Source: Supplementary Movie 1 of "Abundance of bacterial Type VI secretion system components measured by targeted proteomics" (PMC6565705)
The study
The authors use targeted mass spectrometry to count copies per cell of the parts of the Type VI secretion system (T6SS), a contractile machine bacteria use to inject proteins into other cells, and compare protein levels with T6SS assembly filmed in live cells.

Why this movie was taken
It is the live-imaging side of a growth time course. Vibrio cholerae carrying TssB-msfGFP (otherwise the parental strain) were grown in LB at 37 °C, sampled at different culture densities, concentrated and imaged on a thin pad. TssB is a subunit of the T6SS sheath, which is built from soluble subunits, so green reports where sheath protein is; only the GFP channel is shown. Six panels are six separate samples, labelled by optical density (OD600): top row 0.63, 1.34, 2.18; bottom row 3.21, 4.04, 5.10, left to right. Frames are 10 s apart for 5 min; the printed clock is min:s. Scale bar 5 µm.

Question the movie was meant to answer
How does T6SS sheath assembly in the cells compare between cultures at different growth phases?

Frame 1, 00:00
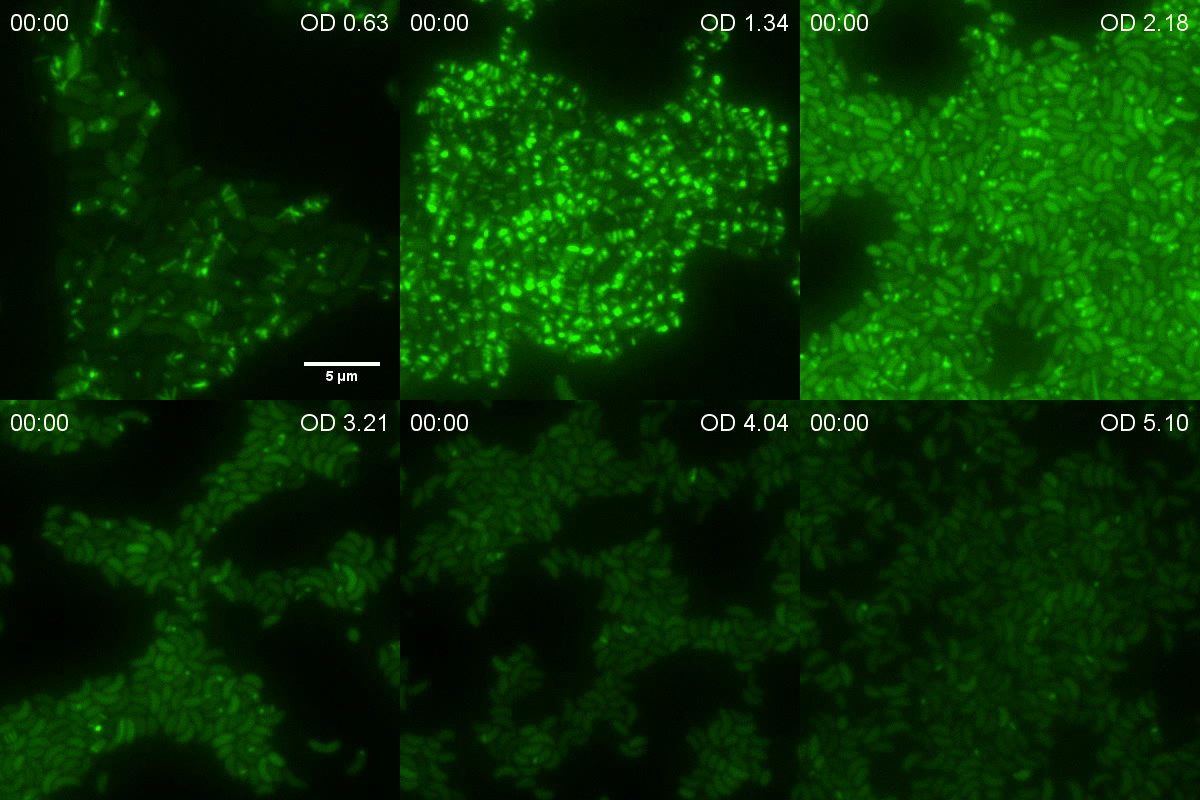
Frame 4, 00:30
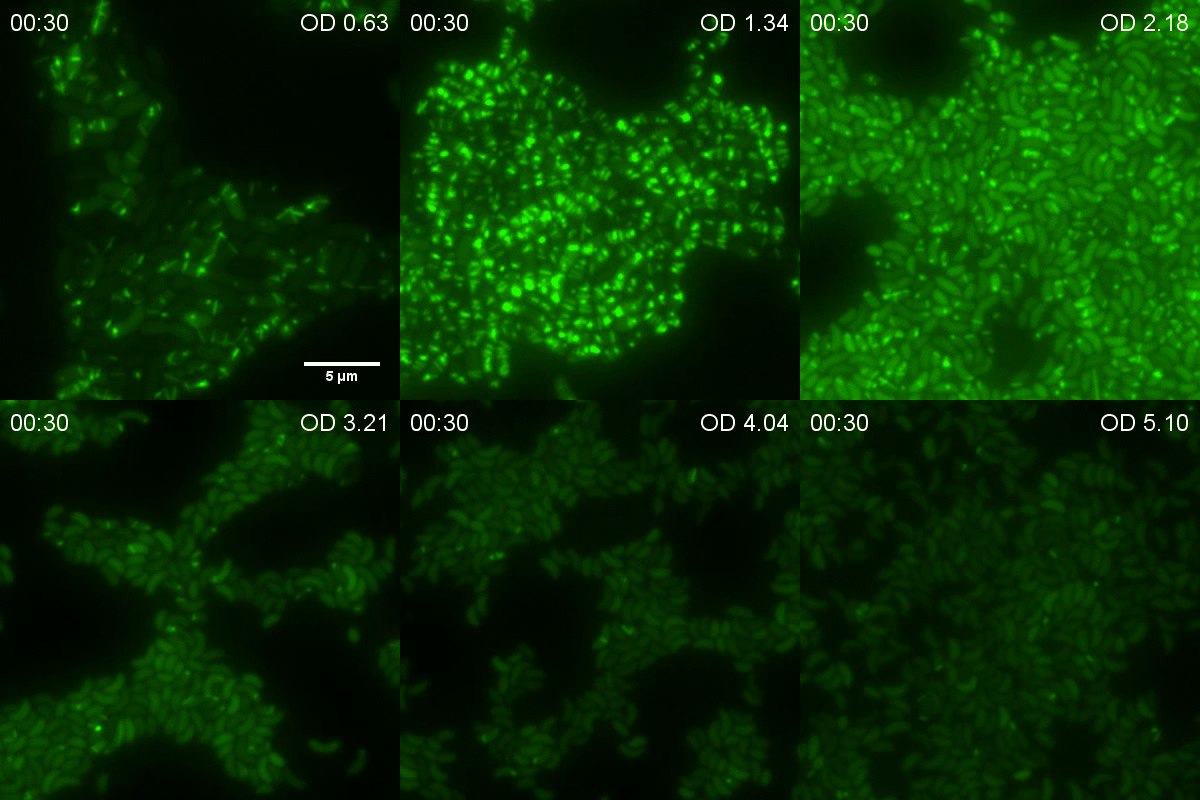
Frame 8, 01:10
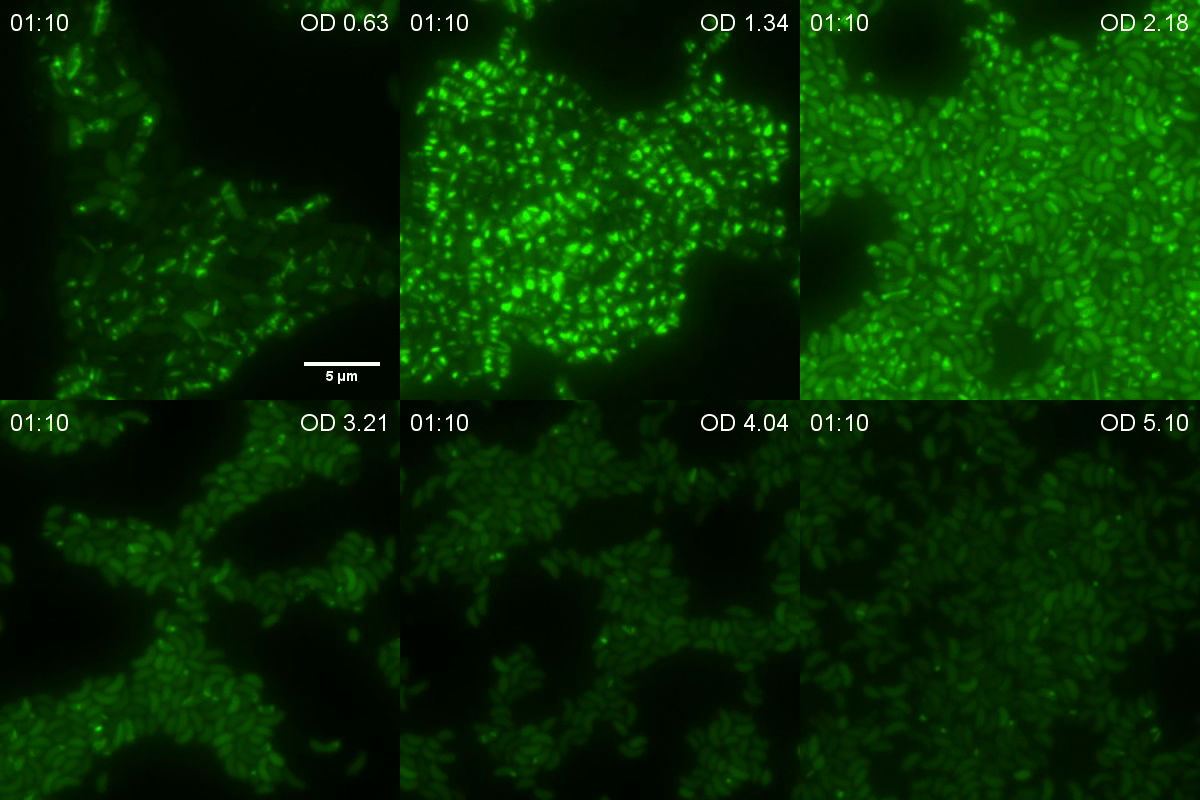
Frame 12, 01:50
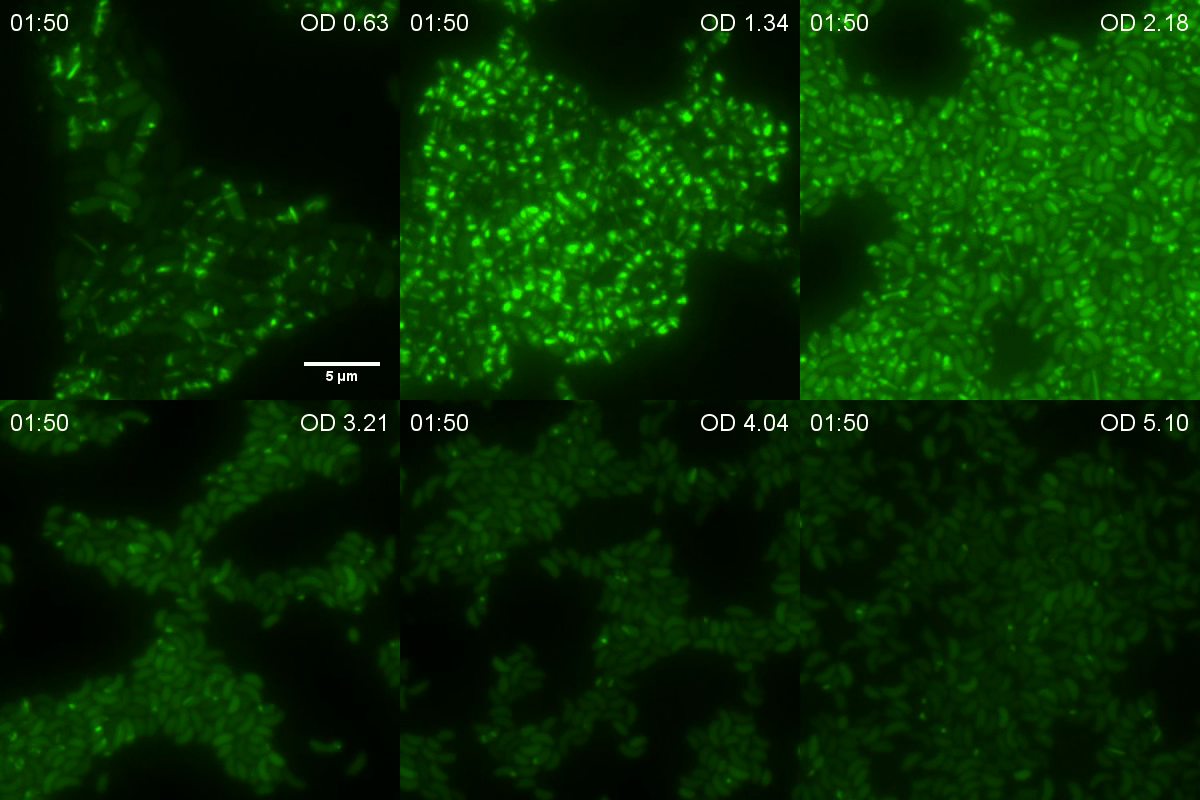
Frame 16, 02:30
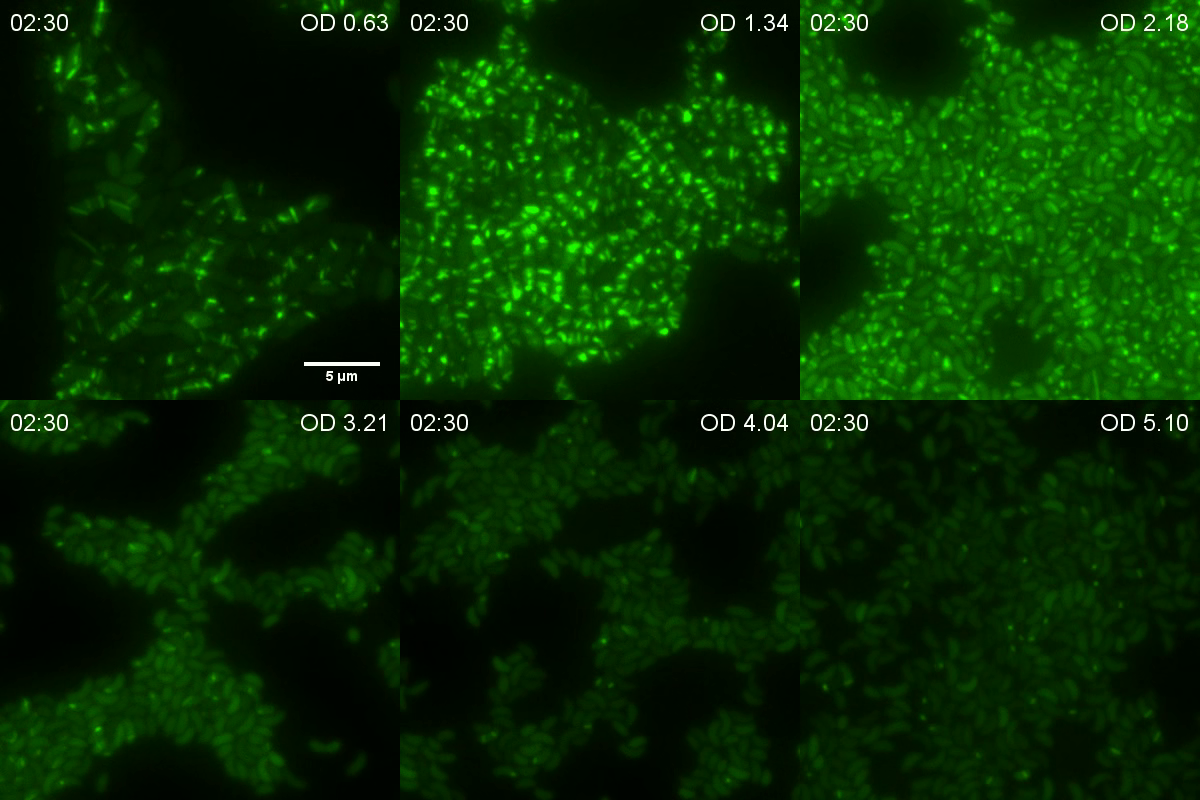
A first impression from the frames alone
Sheath subunit is plentiful but mostly unassembled at OD 2.18. Seen: OD 2.18 cells have the strongest diffuse TssB of the six samples but mostly small foci, while OD 0.63 cells build long streaks above a faint pool. Soluble TssB therefore does not predict assembly across samples. Inference: initiation is limited by something upstream of polymerisation (membrane complex, baseplate, tip or effector), or TssC or Hcp is out of proportion to TssB. Many small foci with few long sheaths could also mean elongation is blocked early, for example by scarce Hcp, which is a different explanation from too few starts. Comparison of amounts assumes shared display scaling.

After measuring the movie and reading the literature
Plenty of sheath protein, few machines, then recovery
In one field of cholera bacteria from a dense culture, the building block of a protein-injecting machine is abundant but mostly unbuilt, as the authors' figure already shows, and during the five-minute movie the machines build up, by about a quarter to nearly double depending on how they are counted.

The cause of the state at OD 2.18 cannot be tested with these data: there is one field, no protein measurement between OD 1.2 and 4, and no spent-medium control.

Vibrio cholerae builds its injection machine by polymerising a sheath from soluble TssB and TssC. The first reader noted that OD 2.18 cells are the most uniformly green of six samples yet carry little assembled sheath. In the one field available this holds: the diffuse floor is the highest of the six, 87 grey levels against 76 at OD 1.34 and 31 at OD 0.63, and the assembled share is about a third of that at OD 1.34. Three details count against the reader's wording. Much of the surplus over OD 1.34 is out-of-focus light, since cell contrast is nearly equal (25.5 and 24.0). Sheaths are not shorter than at OD 0.63, nor fewer per area. And new foci appear per area about as often as at OD 0.63, so a shortage of starts is not visible during the movie.

The paper already holds the main point. Figure 3a shows these fields with 0.99, 2.58 and 0.91 structures per cell. The authors argue that loss of most components cannot explain the loss of assembly, and propose that unstable TssE and VasX act as an off switch. Their chloramphenicol series and double mutant show green cells without sheaths. Extending this to OD 2.18 is inference; TssE is highest at OD 0.8, when structures are few, so it cannot be the only limit across growth.

One thing was missed. The OD 2.18 cells change during the movie. With frame noise averaged, foci rise from 347 to 445 at a fixed threshold, and from 182 to 340 relative to the local floor. A looser filter shows no rise. All four quadrants rise, drift is negligible and texture is flat, and new bars appear in previously uniform cells. Births are steady while losses begin low and climb, as expected if assembly had just resumed, or if firing is slow at first.

A clear rise recurs in one of 17 panels of the other movies, cells lacking VasX at OD 1.5 (445 to 750); the same mutant at OD 0.6 falls, 61 to 33. So VasX is not needed for such a rise, and the rise is not general. Cells had been concentrated and put on an LB pad at growth temperature; nutrients, warming or oxygen may matter, untested. What is left as new is small: a structures-per-cell value at this density may depend on the frame counted.

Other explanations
1. Hcp shortage blocks elongation, ~10%. Against: lengths match OD 0.63; Hcp falls with TssB to ~50% by OD 4. For: Hcp falls to ~67% in CAM.
2. Spike shortage (VgrG2, VgrG3, PAAR to ~30% by OD 4), ~20%; overlaps the start limit, not excluded.
3. TssC out of proportion: ~34% vs TssB ~48% at OD 4, ~10%. Against: CAM holds TssC and still loses assembly.
4. Optical surplus: haze explains much of the excess over OD 1.34; ~30% that the margin over 1.34 is wholly haze. It does not explain the gap from OD 0.63. Cleaved msfGFP untestable here.
5. On-pad rise is focus or bleaching, ~20%. For: the size depends on threshold and one loose filter shows none. Against: flat texture, no drift, bleach-normalised and absolute counts rise, individual new bars.
6. Recovery from cooling, oxygen loss or energy depletion during concentration, or slower firing, rather than resupply of a start protein: as likely as resupply; not testable.

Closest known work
Nearest: PMC6565705 (source, opened). Same: TssB amount does not track assembly, with a proposed cause. Left as new: only the build-up of sheaths during the movie at OD 2.18, one field.
PMC5511345 (passages opened): V. cholerae lacking vgrG1 and vasX makes fewer sheaths (4.44 to 1.57 per cell in 2 min) which polymerise faster. Same idea that starts limit number; differs in using mutants and spheroplasts.
PMC6945064 (passages opened): Agrobacterium needs effectors on VgrG for efficient sheath assembly; other species, no growth phase.
PMC8668125 (abstract opening only): effectors and chaperones modulate assembly in Aeromonas.
PMC6859309: could not be opened; known from its citation in a check.

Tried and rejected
DoG foci count set aside because cell outlines count as foci; its loose setting shows no rise, which is reported. First tophat script gave no output, rerun. Nearest-neighbour births replaced by two-threshold births and losses. Movie 6 tseL/tssE relative counts rejected: few foci by eye and texture changes. Movie 6 vgrG1/tssE fall goes with falling texture, so blur is likely. Movie 2 0-min panel dims strongly (floor 103 to 27) and cannot test a rise. The CAM 20 fall (156 to 66) goes with falling texture (0.063 to 0.054), so it is weak evidence on the need for synthesis and is not used for it. Detector check: zero foci in the double mutant, over 1,000 in WT OD 1.5. No per-cell counts: no phase channel.

